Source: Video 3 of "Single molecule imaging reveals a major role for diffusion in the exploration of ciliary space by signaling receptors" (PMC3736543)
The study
The authors image signalling receptors in the primary cilium of living cultured mouse kidney cells (IMCD3) and ask how much of the receptors' movement is diffusion and how much is motor-driven intraflagellar transport (IFT).

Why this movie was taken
It tests receptor mobility in the cilium by fluorescence recovery after photobleaching (FRAP). Cells stably express the receptor SSTR3 tagged with GFP (shown in grey), which marks the cilium. A 488 nm laser bleaches the distal half of each cilium. Four panels, left to right, each show one cilium: untreated; digitonin (permeabilises the plasma membrane so that cytoplasmic contents, including ATP, are lost); ciliobrevin (a dynein inhibitor); WGA (wheat germ agglutinin, a multivalent lectin that binds glycosylated surface proteins). One image per second; the printed clock runs from 0 to 62 s. Scale bar 2 µm. Base and tip are not labelled, and the moment of bleaching is not stated.

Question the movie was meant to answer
After half of the cilium is bleached, how does the GFP signal in each half change over time, and does this differ between the four conditions?

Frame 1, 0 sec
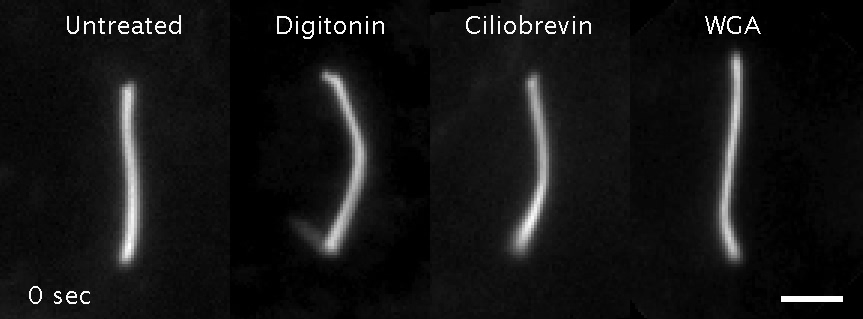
Each primary cilium is a single microtubule axoneme sheathed in its own membrane, and SSTR3-GFP, a somatostatin receptor, sits in that membrane. The receptor fills each cilium along its roughly 6-7 µm length while the surrounding cell is nearly dark, so SSTR3 is strongly concentrated here. In other work, such enrichment depends on targeted delivery and on a transition zone at the base that restricts exchange with the plasma membrane. Inside the cilium, receptors could diffuse in the bilayer or ride IFT trains, driven tipward by kinesin-2 and back by dynein-2.

Bleaching the distal half will separate these routes. Refilling matched by loss from the proximal half would mean that receptors mix within the cilium; refilling without that loss would point to supply from the cell body. Digitonin drains the ATP that motors need, ciliobrevin inhibits dynein, and WGA should crosslink surface glycoproteins and so hold receptors in place.

At 0 s no half has been lost in any cilium, so this looks like the pre-bleach state. Treated cilia still retain abundant receptor, including the digitonin one, as expected for a membrane-embedded protein. The signal is uneven, most clearly in the ciliobrevin cilium, which brightens toward one end; that may be receptor density, or just tilt or focus. A still image cannot reveal mobility.

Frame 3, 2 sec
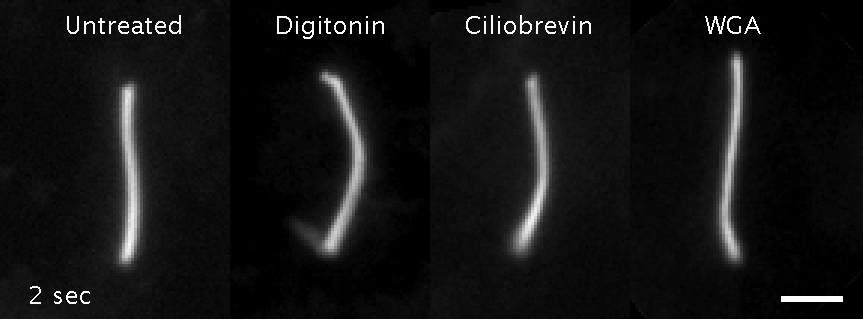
SSTR3-GFP holds a steady distribution in all four cilia from 0 to 2 s: neither half of any cilium dims, so bleaching has still not happened and these frames serve as the baseline. The stable signal also shows that imaging itself costs little fluorescence over this time, so a later sharp loss in one half can be credited to the laser.

Steady does not mean still. Receptors could be exchanging places rapidly along the membrane, but while all of them fluoresce, that exchange leaves the profile unchanged. No distinct bright packet travels along any cilium. IFT trains in mammalian cilia typically move at about half a micrometre per second, so one heavily loaded with receptor could have shifted about 1 µm by now; a small transported fraction would probably be hidden by the dense bulk pool. The ciliobrevin cilium keeps its brighter end, which still fits either receptor density or tilt.

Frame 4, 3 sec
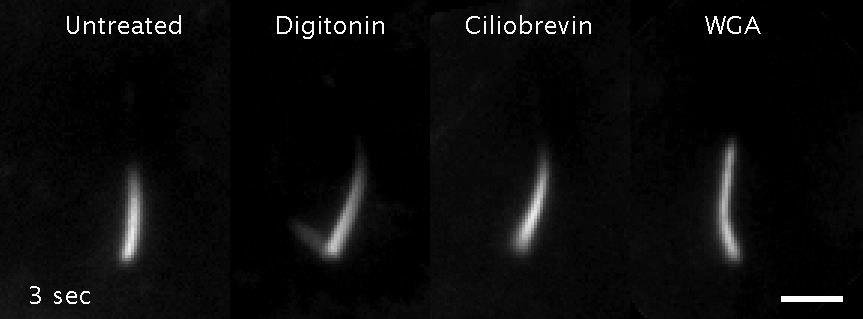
The laser has destroyed GFP fluorescence in the distal half of all four cilia between 2 and 3 s. The receptors themselves are probably still in that membrane, simply invisible. Since the distal half was targeted, the surviving half must be proximal, so the ciliobrevin cilium's brighter end lies toward its base. The digitonin cilium has lost more than half: about 60% of its fluorescence is gone and its border lies nearer the base, so even complete mixing would leave it dimmer than the others.

The border already hints at mobility. In the untreated, digitonin and ciliobrevin cilia, SSTR3-GFP fades gradually toward the bleached half, whereas in the WGA cilium it stays bright almost to an abrupt edge. Receptors that diffuse would mix across the border during and just after the bleach; at a few tenths of a µm²/s, typical of membrane proteins, they would spread roughly 0.7 µm in a second. Lectin crosslinking would prevent this. Differences in laser placement or cilium tilt could also shape the edge, so one frame cannot settle it. The distal halves remain nearly dark, with no clear refilling yet.

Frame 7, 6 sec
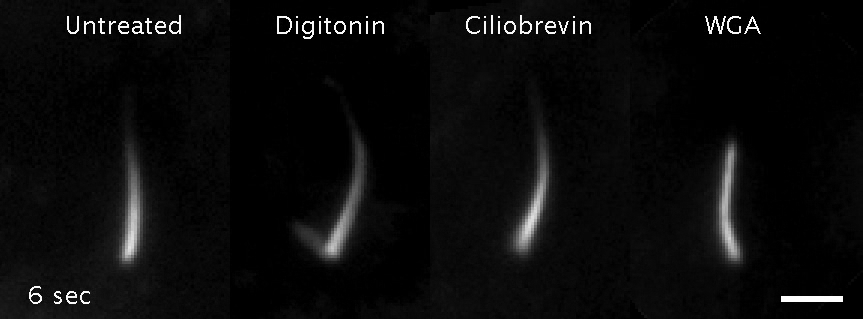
Unbleached SSTR3-GFP is now spreading from the proximal into the distal membrane in the untreated, digitonin and ciliobrevin cilia. In each, a faint, smoothly fading tail lengthens over 3 s until it nearly reaches the tip, while the base stays brightest. No separate packet advances. In the untreated cilium the visible edge extends roughly 2-2.5 µm, farther than a typical IFT train would travel in that time (about 1.5 µm), but within reach of the leading fraction of receptors diffusing at a few tenths of a µm²/s.

The proximal halves are already paying for this: each has dimmed by about 4-7% since 3 s while its distal half gains, and the WGA cilium's proximal half has not dimmed. That is the sign of mixing inside the cilium.

The digitonin cilium refills at a similar pace, which argues against ATP-driven motors if its ATP is indeed gone. Ciliobrevin is a weaker test here, since kinesin-2 could still carry receptors tipward.

The WGA cilium keeps its abrupt edge and dark distal half. This supports lectin crosslinking over laser placement or tilt as the cause, and argues against spontaneous GFP recovery elsewhere.

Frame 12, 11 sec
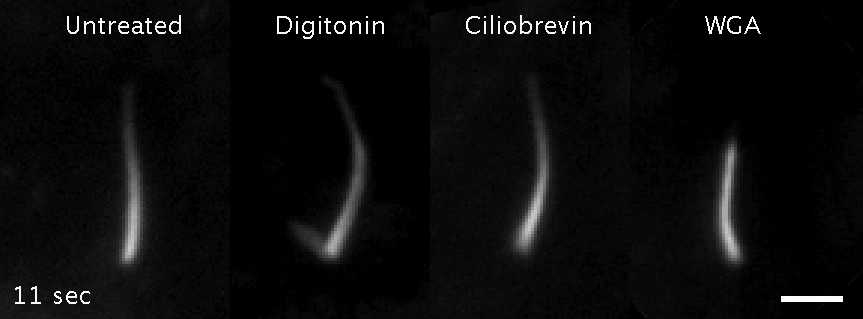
SSTR3-GFP is now evening out along the untreated, digitonin and ciliobrevin cilia: the distal membrane brightens steadily all the way to the tip while the proximal half dims, by about a tenth near the base in each of the three over these 5 s. Gain and loss nearly balance, so each cilium's total fluorescence stays within a few percent. It points to fluorescent receptors moving distally as bleached ones drift back, rather than to fresh supply from the cell body. The WGA cilium's proximal half does not dim measurably, so imaging bleach explains little of the loss.

The gradient flattens smoothly, with no travelling packet, and a base-to-tip slope remains. Diffusion at about 0.25 µm²/s would need roughly 15 s to cut the difference between the halves of a 6 µm cilium to about a third, so partial mixing 8 s after the bleach, with about 60% of the bleach-made difference left, fits. Digitonin does not visibly slow it.

In the WGA cilium the border stays steep, with at most a trace of signal just beyond it, so a few receptors may still creep past.

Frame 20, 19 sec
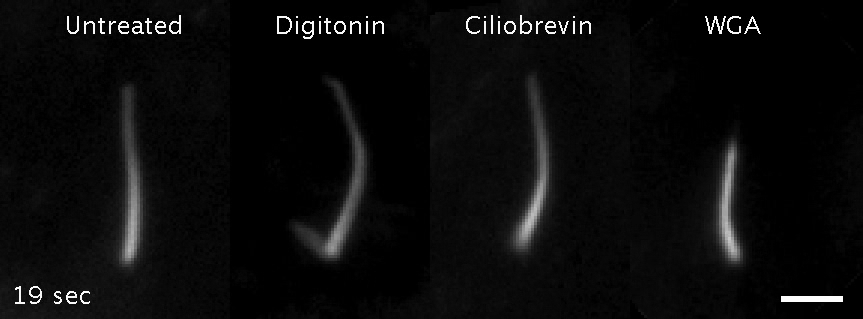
SSTR3-GFP keeps mixing along the untreated, digitonin and ciliobrevin cilia. In the untreated one, the outermost membrane goes from barely visible to clearly fluorescent while the base dims, so the tip is now exchanging receptors with the rest of the cilium. The change is gradual, with no bright packet moving tipward. Diffusion predicts this: net flux weakens as the gradient shrinks, although the two directions of exchange continue.

A base-to-tip slope persists 16 s after the bleach, strongest in the digitonin cilium, where the bleach also reached farthest toward the base. About 40-45% of the bleach-made difference between the halves is left in all three, a little less in the ciliobrevin cilium. This suits receptors diffusing at roughly 0.2 µm²/s, slightly slower than my earlier 0.25; display brightness makes that a rough value. The digitonin cilium mixes at about the same pace as the others, again suggesting that cytoplasmic ATP is not needed.

The WGA cilium still keeps a steep border, with only a faint trace beyond it, so most of its receptors remain held in place on this timescale.

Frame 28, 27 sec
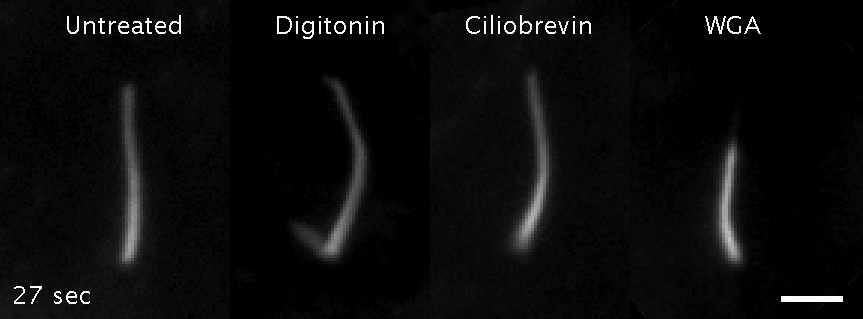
SSTR3-GFP is still mixing, more slowly now. Over these 8 s the distal half gains roughly 15% in all three mobile cilia, and the outermost membrane gains a quarter to a third, while the proximal half loses about 5-7%; the digitonin cilium keeps step with the other two. As the gradient shrinks, more of the receptors crossing in each direction cancel out, so net transfer slows although individual receptors probably move as fast as before. IFT particles in these kidney cells travel at about 0.45 µm/s in other work (PMC4171540) and would cross the whole cilium in about 13 s, yet 24 s after the bleach a smooth base-to-tip slope remains, with about 30% of the bleach-made difference left and no visible moving packet or build-up at the tip. That fits diffusion of the bulk pool, though a small IFT-carried fraction could be hidden.

WGA still holds most receptors: the border stays steep, and the faint trace beyond it reaches slightly farther. That suggests a minor population escapes crosslinking and creeps distally, while the proximal pool stays largely in place.

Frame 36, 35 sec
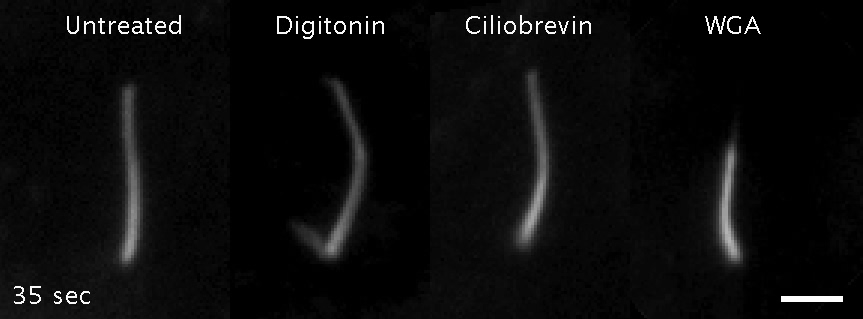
SSTR3-GFP is still passing from the proximal to the distal membrane in the three mobile cilia. Over these 8 s the proximal halves dim by about 5% while the distal halves brighten by 7-8%, and the outermost membrane by slightly more, so the loss still has its distal counterpart. Each cilium's total stays within about 2%, so most of the proximal dimming is transfer, with slow imaging bleach adding only a little; in the WGA cilium, where receptors cannot leave, that bleach takes about 2% in the same time.

A gentle base-to-tip slope persists 32 s after the bleach. About a quarter of the bleach-made difference between the halves is left. Receptors moving at 0.25 µm²/s would have left about a tenth, so they are probably somewhat slower, or a small fraction is retained proximally. Part of the visible slope also predates the bleach, as in the ciliobrevin cilium.

The WGA border remains steep and its faint trace does not clearly advance, so most crosslinked receptors stay put.

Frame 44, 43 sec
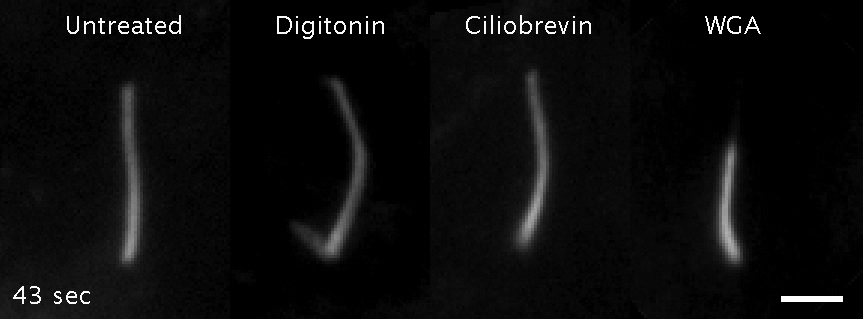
SSTR3-GFP goes on redistributing slowly over these 8 s. In the untreated and ciliobrevin cilia the proximal half loses about 4% and the distal half gains 6-7%; the digitonin cilium shifts about half as much. Receptors probably still exchange in both directions at an unchanged pace, but as the gradient shrinks, less of that traffic alters the profile.

The totals also bear on supply. Forty seconds after the bleach, no cilium is climbing back toward its original overall brightness, and each mobile one has regained at most about 5% of it since the bleach. Fresh receptor from the cell body is therefore too slow to matter here, and the cilium behaves almost as a closed pool. In other work, newly entering Smoothened, another ciliary receptor, could be detected only about 25 minutes after labelling (PMC4132089), as expected if the transition zone restricts exchange. Slow imaging bleach could mask a small influx.

The WGA cilium keeps its steep border, with only a very faint trace beyond it. Its proximal half fades slightly in place, which fits imaging bleach better than escape of crosslinked receptors.

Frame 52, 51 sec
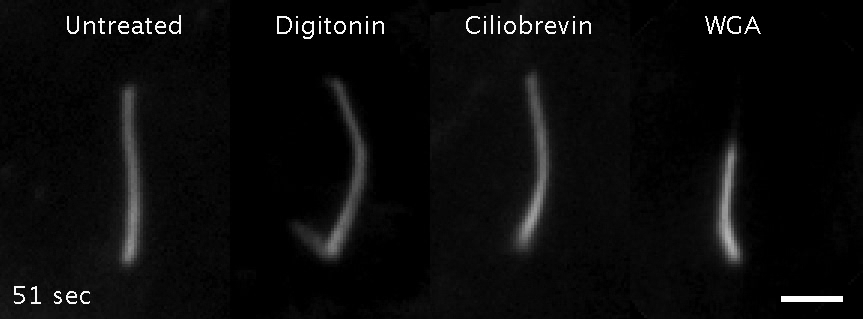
SSTR3-GFP shows only a little further redistribution over these 8 s. The untreated cilium's proximal half dims by about 4% while its distal half holds level, the ciliobrevin cilium's tip still brightens slightly, and the digitonin cilium is nearly unchanged, with no packet moving in any of them. Slow transfer offset by imaging bleach can explain this, while exchange in both directions probably continues unseen.

The WGA cilium's persistent border now gives a rough limit on mobility. Its mid-point has not moved visibly and its foot has spread only about 0.2 µm in the 48 s since the bleach, so most crosslinked receptors diffuse at only about 0.002 µm²/s or less, roughly a hundredfold below the mobile cilia.

The contrast with digitonin is telling. WGA binds outside the cell and should leave ATP and motors available, yet mixing stops; digitonin should remove ATP, yet mixing proceeded. In a companion recording from this study, IFT88 particles still run both ways along a cilium after WGA, so the trains themselves are not frozen. Freedom within the membrane therefore seems to matter more than motor power, although a crosslinked receptor might still be too anchored for a train to pull.

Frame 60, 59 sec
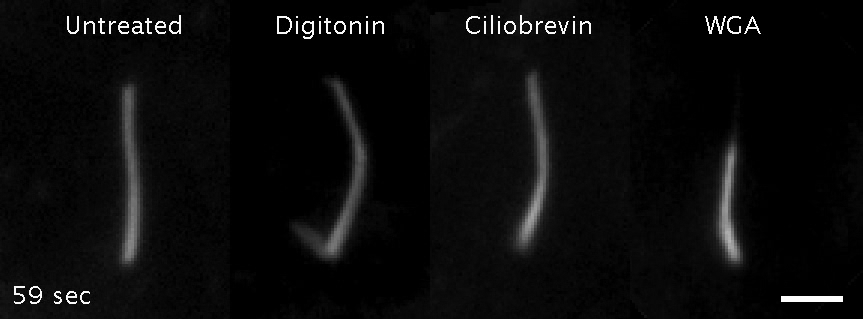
SSTR3-GFP is close to its final distribution. Over these 8 s the untreated cilium's distal half still gains about 5%, most of it toward the tip, and the ciliobrevin cilium's tip a little less; the digitonin cilium hardly changes. Exchange along the three mobile cilia probably continues largely unseen.

The gentle base-to-tip slope in the untreated and ciliobrevin cilia has kept flattening since 43 s: the bleach-made difference between the halves has shrunk by roughly another 40%, to about a tenth of its starting value. That is the slow end of diffusive mixing, and leaves little need for a retained pool; the ciliobrevin cilium's slope is now almost the one it had before bleaching. The digitonin cilium differs: about a fifth of its difference is left and barely shrinks. Some receptors may be held there, but its dark background has been cut to black, which makes the dim distal half look dimmer than it is.

The WGA cilium still has its steep border and barely visible distal trace 56 s after the bleach, so crosslinking outlasts the whole period in which the other cilia mixed. Together, the four cilia favour diffusion for most SSTR3, without excluding a small motor-carried fraction.

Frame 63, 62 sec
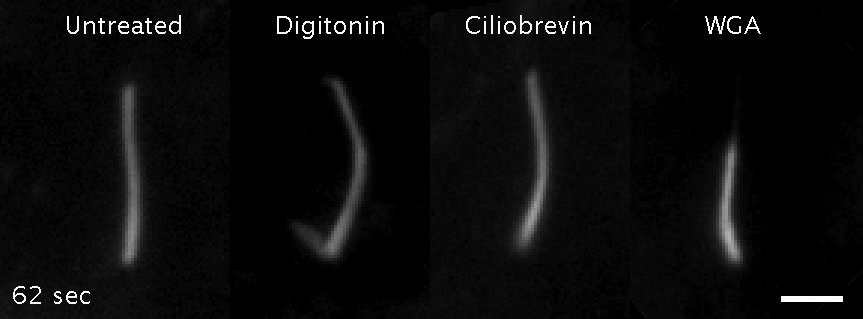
SSTR3-GFP does not visibly redistribute in these last 3 s: each cilium keeps its profile, and the small brightness differences are no larger than frame-to-frame flicker. The movie therefore ends with the untreated and ciliobrevin cilia nearly mixed, the digitonin cilium levelled off with a somewhat dimmer distal half, and the WGA cilium still divided at its bleach border 59 s after the laser.

To answer the question: in the untreated, digitonin and ciliobrevin cilia the distal half refilled as the proximal half dimmed, about two-thirds of the way within 24 s and more slowly after that, so receptors mix within a nearly closed ciliary membrane. The early pace was alike in all three, about 0.2 µm²/s, so digitonin and ciliobrevin did not visibly slow it; WGA nearly abolished it. Diffusion that needs neither cytoplasmic ATP nor dynein best explains the bulk movement.

With one cilium per condition, small rate differences cannot be judged, drug efficacy is not shown here, and a minor IFT-carried fraction would need single-molecule tracking to detect.

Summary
SSTR3-GFP sits in the membrane sheathing each primary cilium, concentrated well above the rest of the cell. At 0-2 s it filled all four cilia. Between 2 and 3 s the laser destroyed fluorescence in the distal halves, and somewhat more than half in the digitonin cilium, probably leaving invisible receptors in place. By 6 s, unbleached receptors in the untreated, digitonin and ciliobrevin cilia had spread distally as a smoothly fading tail while the proximal halves began to dim. Bleached and fluorescent receptors went on mixing: about 60% of the bleach-made difference between the halves was left at 11 s, 30-35% at 27 s, and about a tenth at 59 s in the untreated and ciliobrevin cilia, which were still evening out late in the movie. The digitonin cilium levelled off with about a fifth left. No packet was seen travelling, and no cilium regained its original brightness, as expected for a nearly closed pool; known transition-zone restriction could explain this. In the WGA cilium the border stayed steep to 62 s, probably because the lectin crosslinks surface glycoproteins, including the receptor. Its fluorescence fell by about a tenth from 4 to 62 s, mostly in place, probably through imaging bleach.

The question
After bleaching, the distal half refilled while the proximal half dimmed in the untreated, digitonin and ciliobrevin cilia (6, 11, 19, 27, 35 and 43 s), with ever smaller changes to 62 s. Their early pace was alike, about 0.2 µm²/s. In WGA the distal half stayed almost dark, most receptors moved at about 0.002 µm²/s or less, and the proximal half faded only slightly. The movie answers the stated question clearly in qualitative terms: WGA differs strongly, the other three look similar. It answers the study's wider question, diffusion versus IFT, only partly. Bulk mixing that persists in digitonin and ciliobrevin favours diffusion. In a companion recording IFT88 particles kept running after WGA, so stopped trains do not explain the WGA block. But drug efficacy is not shown, each condition has one cilium, and a motor-carried fraction too small to stand out as a moving spot of about a tenth of the local brightness would be hidden.

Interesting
1. The untreated and ciliobrevin cilia nearly return to their pre-bleach profiles, but the digitonin cilium stops with its distal half at about a third of its original brightness and its proximal half at about a half. Some receptors may be immobile once the cytoplasm is lost. Confidence is low, since the panel's background is cut to black, which understates dim signal, and there is one cilium. Test: unclipped, background-corrected profiles from many cilia, with a second bleach or single-molecule tracking.

2. In the WGA cilium a very faint trace beyond the border grows throughout, reaching about 3% of the original brightness within a micrometre or so of the border by 62 s. A small population may escape crosslinking, perhaps under-glycosylated receptors. Confidence is fairly high that the trace grows, low for the cause. Test: WGA dose series, glycosylation-site mutants, and competition with N-acetylglucosamine.

3. A dim, oblique GFP-positive structure meets the base of the digitonin cilium throughout, including before the bleach. After the bleach it changes far less than the adjoining ciliary base, which loses over a third of its signal, so it seems not to exchange freely with the cilium. It could be a ciliary pocket, nearby receptor-bearing membrane or part of another cilium. Confidence is high that it exists, low on identity. Test: axoneme, transition-zone and pocket markers, and bleaching it alone to see whether it exchanges with the cilium.

